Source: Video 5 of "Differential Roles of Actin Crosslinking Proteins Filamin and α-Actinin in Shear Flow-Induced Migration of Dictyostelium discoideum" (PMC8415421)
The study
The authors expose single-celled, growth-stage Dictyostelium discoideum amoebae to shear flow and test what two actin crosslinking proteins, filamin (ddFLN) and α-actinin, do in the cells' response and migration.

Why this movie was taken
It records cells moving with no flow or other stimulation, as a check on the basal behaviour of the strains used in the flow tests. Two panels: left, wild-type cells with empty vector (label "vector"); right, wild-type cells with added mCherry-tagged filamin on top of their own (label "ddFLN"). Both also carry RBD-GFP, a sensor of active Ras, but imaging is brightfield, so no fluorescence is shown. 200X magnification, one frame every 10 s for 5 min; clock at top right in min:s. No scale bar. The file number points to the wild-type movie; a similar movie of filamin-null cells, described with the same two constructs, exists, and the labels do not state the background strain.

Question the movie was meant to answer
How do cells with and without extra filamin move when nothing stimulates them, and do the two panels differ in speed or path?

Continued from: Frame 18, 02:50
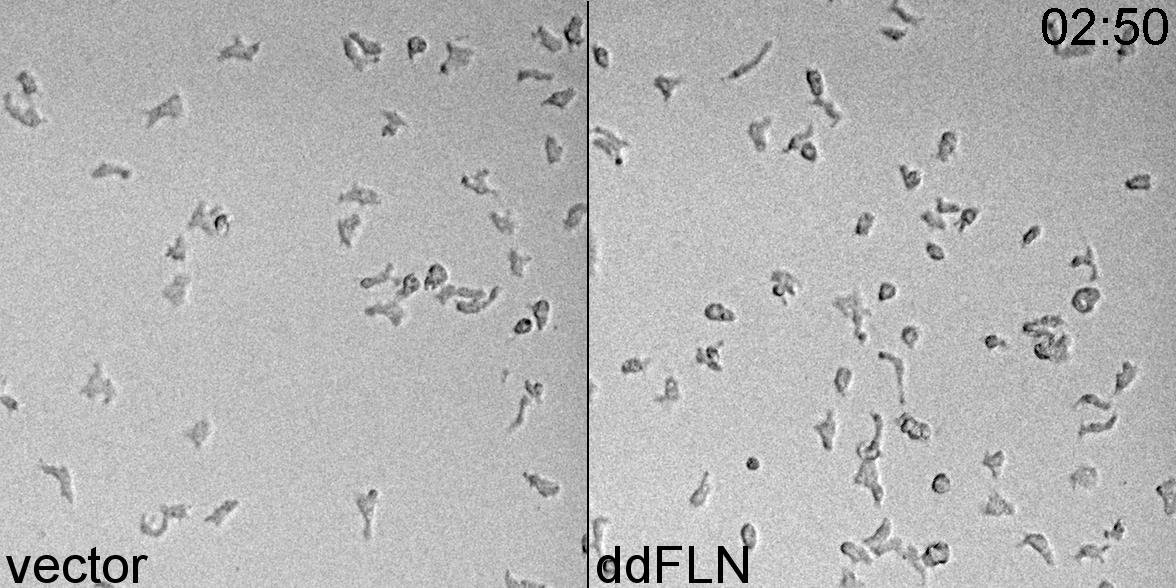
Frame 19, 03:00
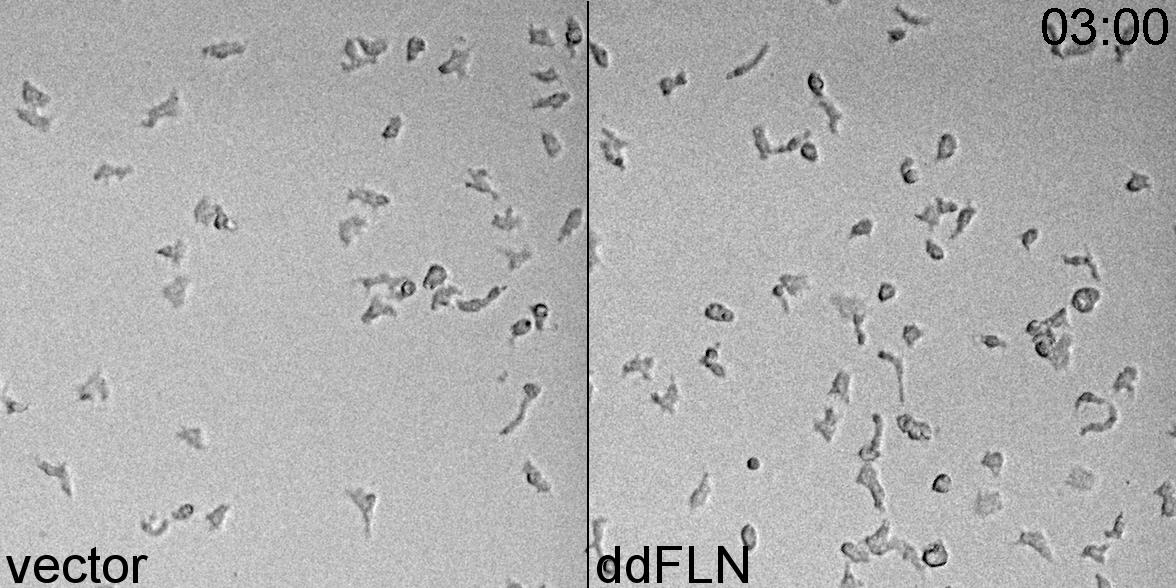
Several ddFLN cells are flattening and reaching outward, so extra filamin does not prevent fast spreading. In 10 s one compact, dark cell spreads into a pale, lobed body, its neighbour grows three points, and a broad lobe ahead of a knobbed tail becomes paler, as expected of a thinning front. Local Ras and Arp2/3 activity probably drives this. An oval ddFLN cell and two rounded ones also gain corners, which weakens the idea that the compact cells there form a fixed, non-crawling class. Other round cells and a hooked, long-tailed cell barely change, so activity remains uneven.

A thin process now bridges two ddFLN cells, and two curved neighbours meet in a C that could be mistaken for one cell's cup.

In the vector panel, a star-shaped cell withdraws its points into an oval, while a branched cell resolves into a rounded body with a long tail. The typical vector cell moves about 0.19 of a cell length in these 10 s, against 0.10 with extra filamin. Fast spreading in the ddFLN panel is therefore not matched by equally fast travel.

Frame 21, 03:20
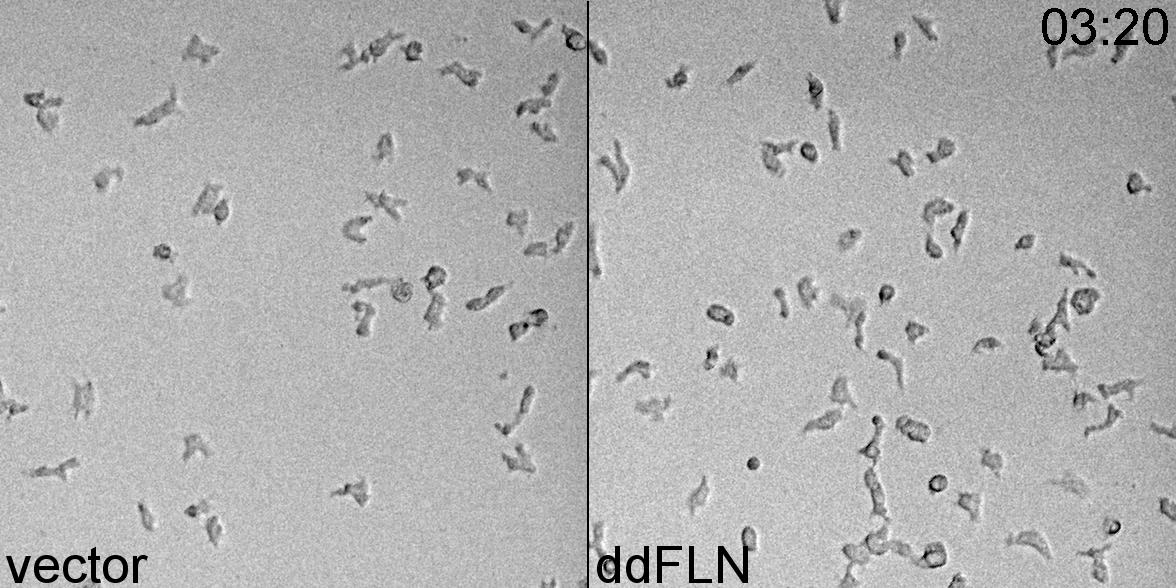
The amoebae are again exchanging fronts and contacts, with a few shifting by about a body length. In the vector panel, a cell beside the crowded centre narrows from a star to a spindle and reaches its neighbour, while a long-tailed cell pulls its tail in within 10 s and then grows side points, consistent with myosin II contraction followed by renewed protrusion. The dark ring-shaped cell flattens into a broad, paler disc, more consistent with re-spreading than with a closing macropinocytic cup. Two rounded cells below it touch, and a star-shaped vector cell rounds up dark.

With extra filamin, the C opens into separate elongated cells, supporting the two-neighbour reading, and a forked profile separates into two spindles, probably cells that had overlapped. A ragged cell extends two long prongs, as if competing fronts were both sustained, while slender neighbours shorten. Several round ddFLN cells stay parked and one more rounds up. Protrusion and retraction remain comparably quick in both panels, without a shared direction.

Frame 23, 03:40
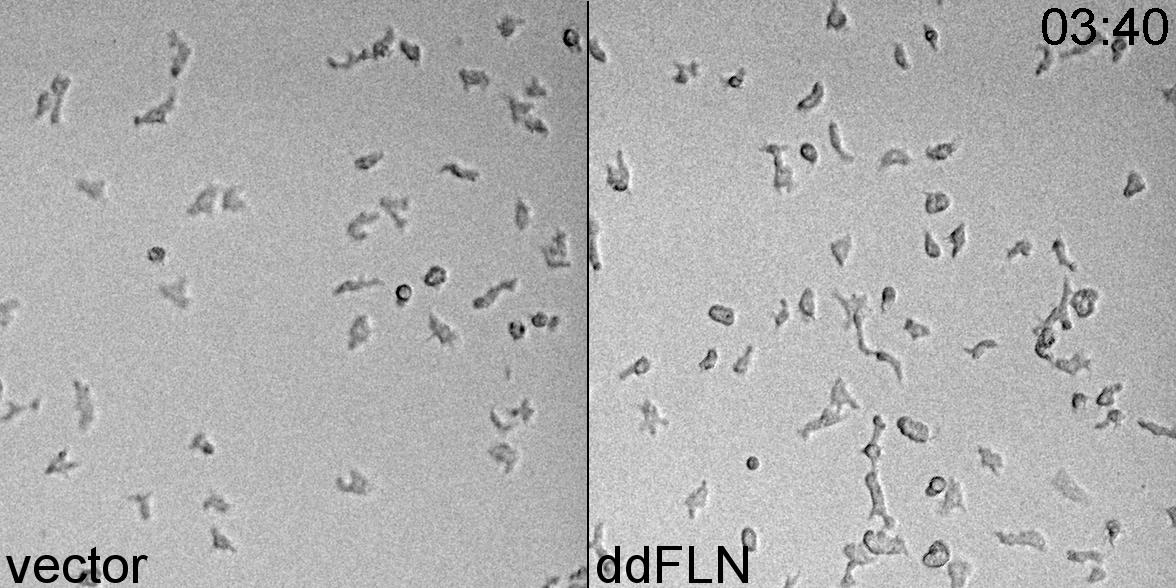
The amoebae are mostly exchanging contacts and contracting, with modest travel. In the vector panel, the disc I read as re-spreading at 03:20 instead contracts to a small, dark ring beside its slender neighbour, so that spreading was brief; slight defocus midway affects darkness but not this shrinkage. A neighbour peels off another dark rounded cell, grows side branches and becomes spiky. Two touching rounded cells also part, while a different pair merges into one branched outline and a dark cell flattens as it leaves its partner.

With extra filamin, the two-pronged cell shortens its prongs toward a dark base, probably as cortical contraction overtakes protrusion. An arched cell folds into a compact body, and several slender cells near the crowded edge also become compact. Elsewhere a ragged cell beside a round one lengthens, while two others link end to end. Several round ddFLN cells remain parked, including one that a spreading neighbour reaches. Compaction in both panels gives no clear evidence of a filamin-specific effect.

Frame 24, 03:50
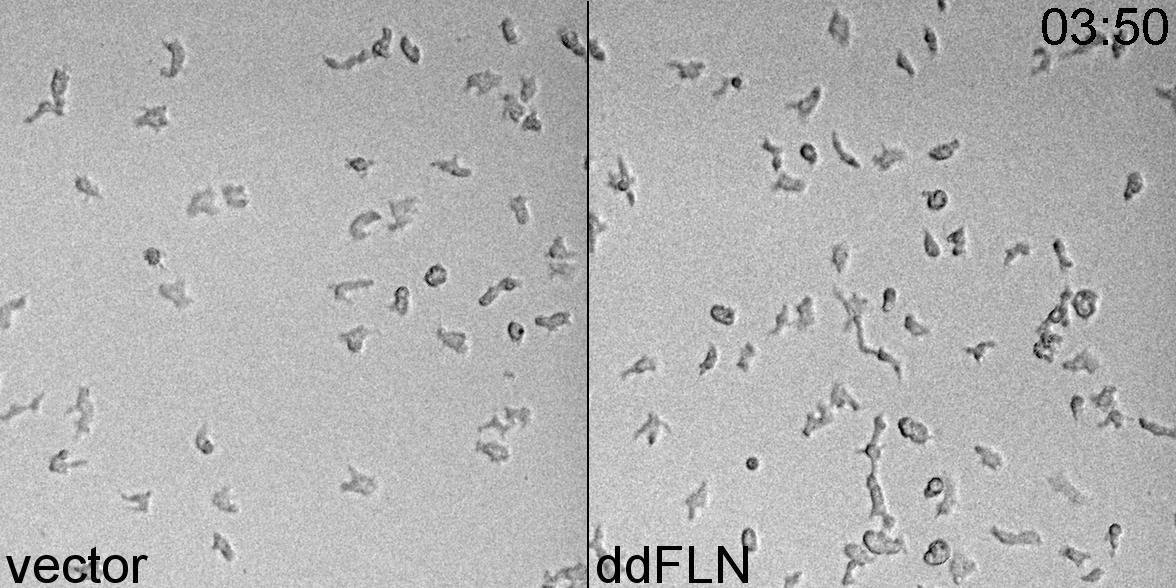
The amoebae are re-spreading after the last contractions, again showing that rounding can reverse within one frame. In the vector panel, the small dark ring-shaped cell lengthens into a two-lobed body. Its contraction was therefore transient, and renewed actin-driven protrusion is more likely than closure of a macropinocytic cup. A forked vector cell fills the space between its prongs and becomes a broad, pale fan, as if actin-rich lobes had merged, while its curved neighbour keeps its arc. Another vector cell swaps an elongated shape for three corners, and a long one shortens into a star.

With extra filamin, a T-shaped profile resolves into two bodies, so it was probably two touching cells; a ragged elongated profile also separates. A dark compact ddFLN cell flattens and a rounded one becomes a spindle, while part of the crowded chain contracts. Several round ddFLN cells stay parked beside these active neighbours, but a dark round vector cell also barely moves. Reshaping looks equally quick in both panels, yet the typical shift is again shorter with extra filamin, about 0.11 against 0.17 of a cell length.

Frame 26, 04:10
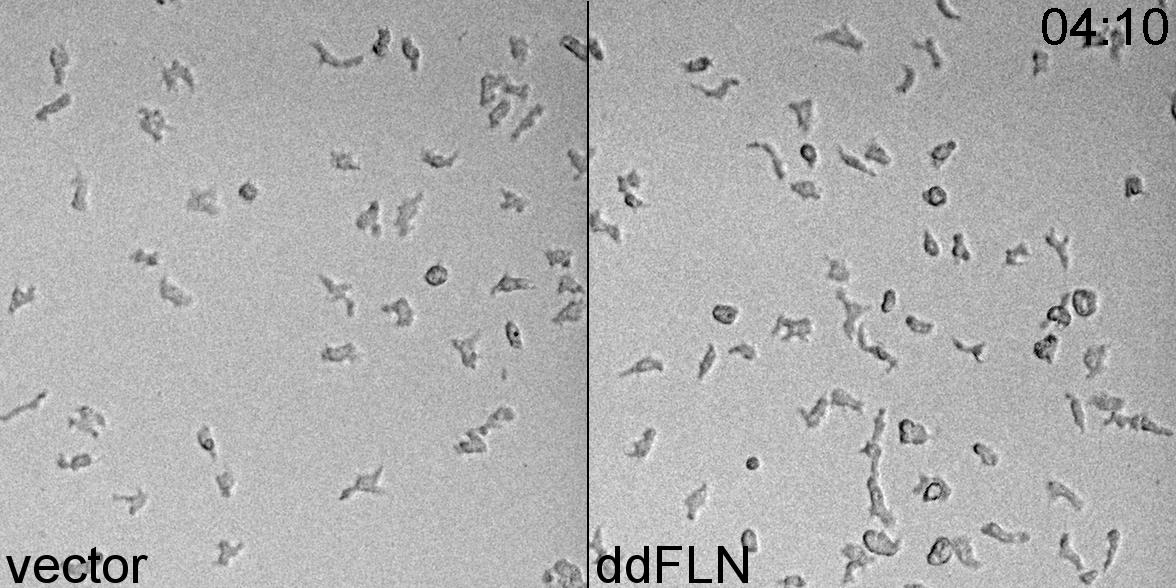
The amoebae keep reopening competing fronts while travelling little. In the vector panel, a rod-shaped cell sprouts a side branch into a Y within 10 s, then bends as one arm loses ground, as expected if a new Ras/Arp2/3 patch briefly challenges the existing front. The broad fan narrows into an elongated body and its curved neighbour loses its arc, so the fan's filled-in front was short-lived. One vector cell rounds up dark and draws away from its spread neighbour, while another dark cell flattens, showing that rounding and re-spreading run in parallel.

With extra filamin, a slender cell parts from its neighbour, another pair merges into one many-cornered outline, and part of the crowded chain compacts into dark bodies. A parked oval cell turns angular and a pale neighbour spreads around or over a ring-shaped one. About half a dozen round ddFLN cells still barely move, and a long vertical chain holds, so crowding and attachment continue to confound any comparison of crawling.

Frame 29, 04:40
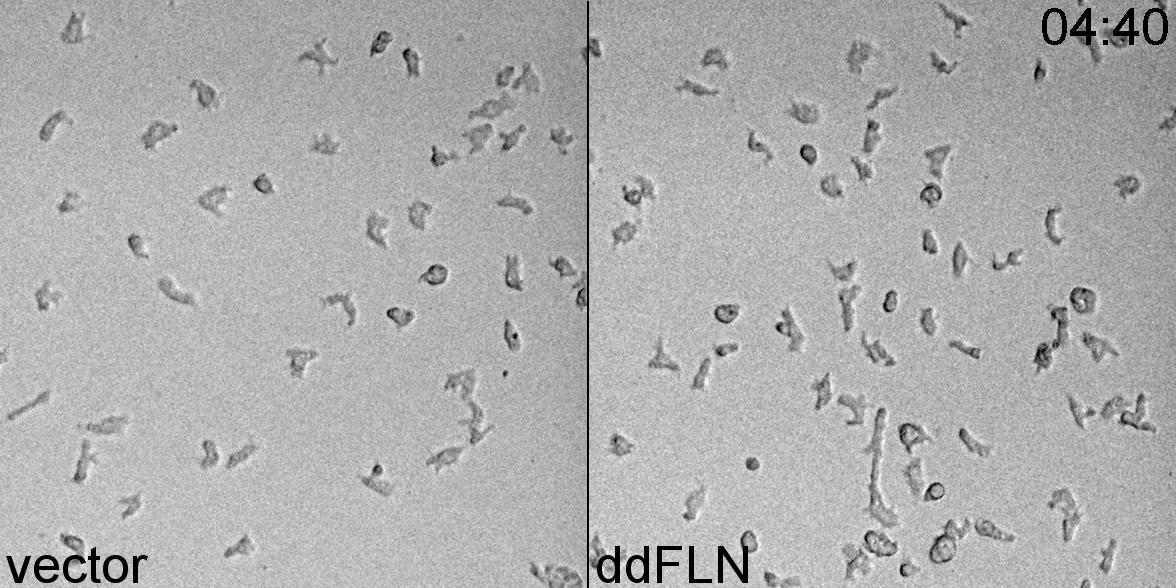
The amoebae are steering by replacing one front with another, and a vector cell shows this clearly. Lying lengthwise, it grows a side pseudopod, withdraws its old arm to a stub, and by 04:30 is a rod turned about 90°; by 04:40 it is already putting out another side process. A new Ras/Arp2/3 patch probably won while myosin II retracted the loser, turning the cell with little travel. Nearby, another vector cell spreads into a triangle, advances about a body length and reaches a shifting pair. Two others meet and part, an arched cell compacts, and a long-parked round one grows a pointed process.

With extra filamin, a small oval cell fans into a broad triangle within 20 s, a spindle grows three prongs, and a many-cornered cell narrows to one axis. The pale cell around the ring-shaped one pulls away, confirming two overlapping cells. Several round ddFLN cells hold position. The long vertical chain keeps its upper tip in place but smooths from beaded to nearly continuous, above a spread lower lobe, so it is not simply static. Front switching is similarly quick in both panels; about a quarter of tracked vector cells travel over 0.7 of a cell length in these 30 s, against about a tenth with extra filamin.

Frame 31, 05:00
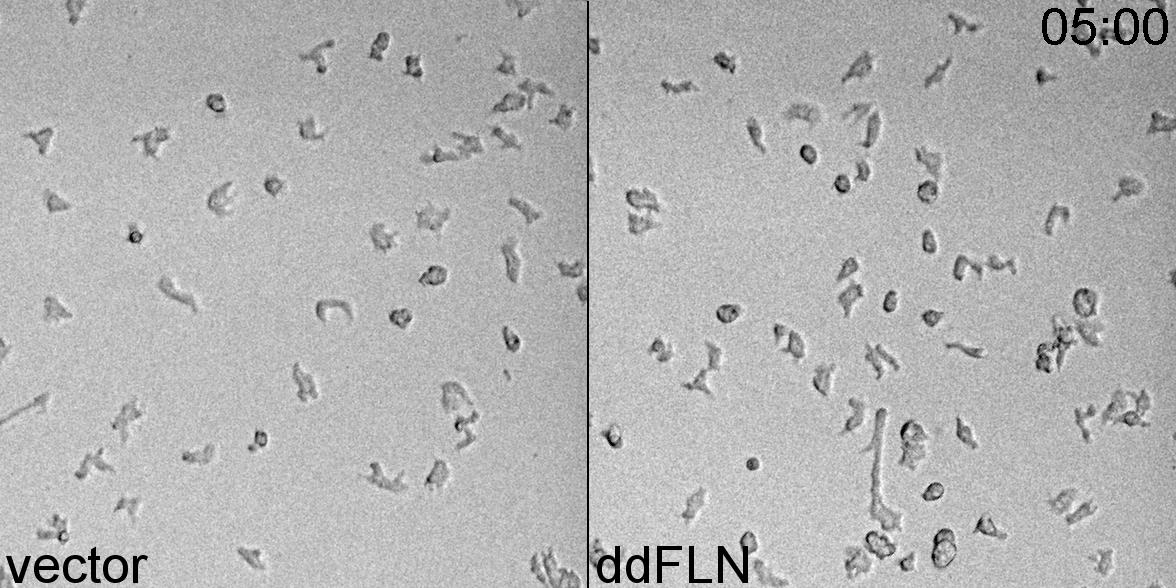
Compaction and reopened fronts dominate the final 20 s. In the vector panel, a spread cell and a slender one each round into dark bodies between 04:50 and 05:00, consistent with cortical contraction and loss of spread area. The compacting arched cell reopens into a smooth arc, while a T-shaped cell lengthens and advances about a body length.

With extra filamin, a spindle grows a side arm, then bends into an arch whose new end reaches its neighbour; a renewed Ras/Arp2/3 patch probably drives this turn. A pale, spread neighbour of another cell rounds up dark, matching the vector behaviour. The long vertical strand keeps its upper tip fixed while its side spur thins to a hair, its shaft turns smooth and its lower lobe stays spread. It is therefore unlikely to be wholly inert; cells joined end to end, or one cell drawing out a stuck tail, would both fit.

Over five minutes, cells in both panels wander without a strong shared direction and reshape equally fast. The ddFLN cells cover less ground, typically just over half a cell length per minute against nearly three quarters in the vector panel. More parked cells explain part of this gap, and with one crowded field per strain it is suggestive, not established.

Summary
Growth-stage Dictyostelium cells generate their own movement. In other work, spontaneous cortical Ras patches drive Arp2/3-dependent actin protrusion, while myosin II retracts losing fronts and rears (PMC7465517). These molecules were not visible here. From 00:00, multi-pronged cells in both panels resolved into single axes, then split again. A Y-shaped front formed in a vector cell by 01:30. Shifts were only a tenth to a fifth of a cell length per 10 s, but added up: several vector cells travelled about a body length in the 30 s to 02:10, in different directions. Cells rounded and re-spread, often within one or two frames, around 02:20–03:00 and 03:40–03:50. By 04:30 one vector cell had turned about 90° by growing a side pseudopod and withdrawing its old arm. Contacts were mostly brief, and several apparent cups came apart into separate cells. ddFLN cells reshaped in the same ways: a slender one retracted sharply by 01:10, compact ones flattened at 03:00, and one bent into an arch by 05:00. Several round ddFLN cells stayed almost fixed throughout.

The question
Without stimulation, cells in both panels wander with frequent shape changes. Path shape does not differ: net displacement over path length is about 0.8 over a minute in both. Outline turnover in crawling cells is also equal. Speed differs modestly here. The typical vector cell moves about 0.73 of a cell length per minute and the typical ddFLN cell about 0.55, and the ddFLN median is lower in every interval described. The ratio is about 1.3, but the uncertainty between cells (roughly 0.9–1.8) includes no difference. Parked cells account for part of it; among crawling cells the ratio is about 1.2 and no clearer. Vector cells also share a weak drift, about a fifth of their speed, which may be chance. In the paired filamin-null movie, cells given filamin are not slower than vector cells, so filamin does not slow crawling in every background. The movie answers the question partly: no path difference, and a possible small slowing that needs repeats. The movie's legend states a wild-type background; brightfield does not show filamin level.

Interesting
1. Parked and crawling cells coexist. About eight to ten ddFLN cells barely move while followed, against two or three vector cells, in fields of about 60 and 40. They could have high filamin, weak adhesion, or be near division or dead; one small, dark ddFLN cell never changes. Confidence is high for immobility, low for a filamin link. Correlate mCherry intensity with speed at matched density, adding viability and adhesion imaging.

2. Rounding is fast and often reversible in both panels (02:20–03:00, 03:40–03:50); about two thirds of completed episodes last one frame. It may reflect alternating contraction and Ras-driven spreading. Confidence is moderate, since overlap and focus can mimic it. Image RBD-GFP, myosin II and the contact area by TIRF, with and without blebbistatin.

3. A body in the vector panel with nearly twice the usual cell area stays whole until 02:10, then parts into two cells of usual size by 02:20. Two cells pressed together is the simpler reading; cell division is the alternative, though no symmetrical furrow was seen. Confidence is low. A nuclear label would decide.

4. A ddFLN strand nearly four cell lengths long keeps its upper tip almost fixed while changing from beaded (03:40) to smooth (05:00), and its side spur thins. Separate cell bodies lie along it at 02:10, so cells joined end to end are likely; a cell with a stuck tail, or cells along a fibre, remain possible. Confidence is low. Membrane and nuclear labels would distinguish these; repeats would test whether filamin matters.

